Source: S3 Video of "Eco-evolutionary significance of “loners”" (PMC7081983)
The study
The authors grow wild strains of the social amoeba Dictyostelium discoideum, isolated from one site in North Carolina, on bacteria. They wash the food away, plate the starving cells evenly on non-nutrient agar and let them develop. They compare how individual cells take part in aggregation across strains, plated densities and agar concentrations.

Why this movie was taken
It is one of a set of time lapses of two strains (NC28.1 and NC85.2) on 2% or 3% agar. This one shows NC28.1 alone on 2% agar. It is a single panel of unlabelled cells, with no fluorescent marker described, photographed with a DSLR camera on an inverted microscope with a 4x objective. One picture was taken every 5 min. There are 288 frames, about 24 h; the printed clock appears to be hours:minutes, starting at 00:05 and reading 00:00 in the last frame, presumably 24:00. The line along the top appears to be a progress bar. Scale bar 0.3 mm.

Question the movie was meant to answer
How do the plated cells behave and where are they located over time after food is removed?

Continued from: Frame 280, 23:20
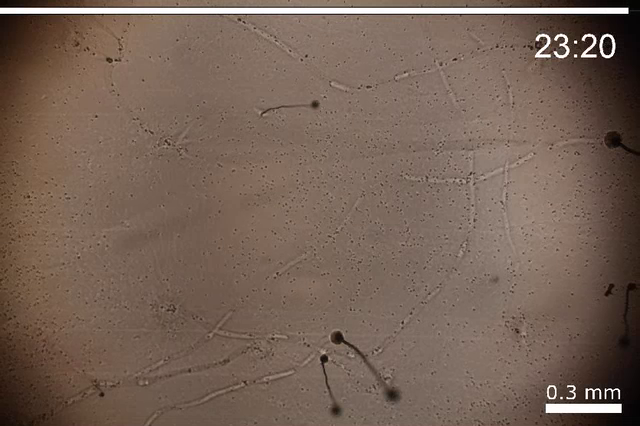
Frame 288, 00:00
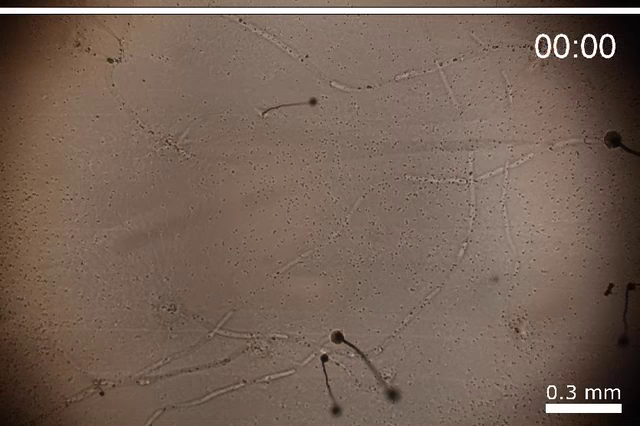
NC28.1 ends the day with its fruiting bodies at a standstill while the cells outside them keep moving. Over the last 40 min the contracted lower slug's fruiting body stays near 0.31 mm, and the earliest starter and right-edge body do not measurably lengthen. That supports spent prestalk supplies, with rigid cellulose stalks probably now holding the heads up. Only the upper-field head shifts, wobbling by about 10–15 µm between pictures, which again fits swaying. The Y slug's base holds, its head still unseen, and the miniature fruiting body on the lower-left trail does not grow.

Specks on the cleared agar continue to change places while marks on a sheath trail hold theirs, so many of those left out are living, motile amoebae. They wander singly and give no sign of a second aggregation.

From one lawn, then, cells reached two places: fruiting bodies, often far from their mound sites, and dispersed positions outside them. Why these loners stayed out, and whether they can feed and divide again, cannot be judged here; giving them bacteria would test it.

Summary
Starving NC28.1 amoebae go from independent cells to fruiting bodies within a day. Their initial clumps disperse between about 01:05 and 02:35, leaving an even lawn. Files appear locally by 06:05, and branched streams feed separate centres from about 06:50. Cells probably relay cAMP pulses, crawl toward the source and adhere to one another; none of these signals is visible. Centres start unevenly, with one lagging at 08:55 while others are already dark mounds. Most streams have drained by 09:55. Mounds extend fingers from 10:05 and become slugs by 11:25, which travel at roughly 10–16 µm/min and leave trails. The smallest slug stops by 13:45, and stalks are visible from about 15:10. The largest body remaining in view shows a stalk by 18:15, and a clump dropped by a slug makes a miniature fruiting body by about 20:10. Prestalk cells probably build these stalks and lift the prespore mass. Lengthening has nearly ceased by 20:50, while scattered cells outside the fruiting bodies go on crawling to the end.

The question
The movie answers this partly. Collective behaviour and location are clear: cells cover the agar at 00:05, converge on separate centres at 08:55, migrate as slugs at 13:45, and stand as fruiting bodies at 18:55 and 00:00 (presumably 24:00). Many end up away from the mound where they gathered. Specks persist between former territories from 08:55 to the end without regathering. After 15:10 many change places within 30 min while marks on an old trail hold still, so they behave as living, motile loners. Their exact number and their ability to regrow are not settled, because single cells are unlabelled and poorly resolved, compression hides specks before about 12:35, and some may be debris. Slugs and heads leave view, and one movie cannot compare strains, densities or agar concentrations.

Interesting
1. The smallest slug stops migrating and culminates before the larger Y slug: it rounds by 13:45, whereas the Y slug halts near 16:10. Size may set how long migration lasts. It cannot be the whole rule for when a stalk forms, since the even smaller dropped clump shows one only after 19:05. I am moderately sure of the pattern in these few bodies, but not of the cause. Measuring many slugs, or cutting slugs to set sizes, would test it.

2. Cells can leave the collective and still develop. The compact clump dropped at the Y junction builds its own fruiting body, and a stream fragment that never reached its main mound also makes one. Single specks left on trails may likewise have aggregated first. I am sure of the two small fruiting bodies, less sure where the wandering loners came from. Sparse fluorescent labelling and added bacteria would test this.

3. Two pairs of slugs meet, in the upper left at 11:25 and in the lower left at 12:20. In each case separate fronts leave the meeting point, and the lower pair fully separates at 13:00–13:05. Each tip may keep control of its own body even if cells are exchanged. The meetings are visible; exchange is unknown. Differently labelled slugs steered into contact would test it.

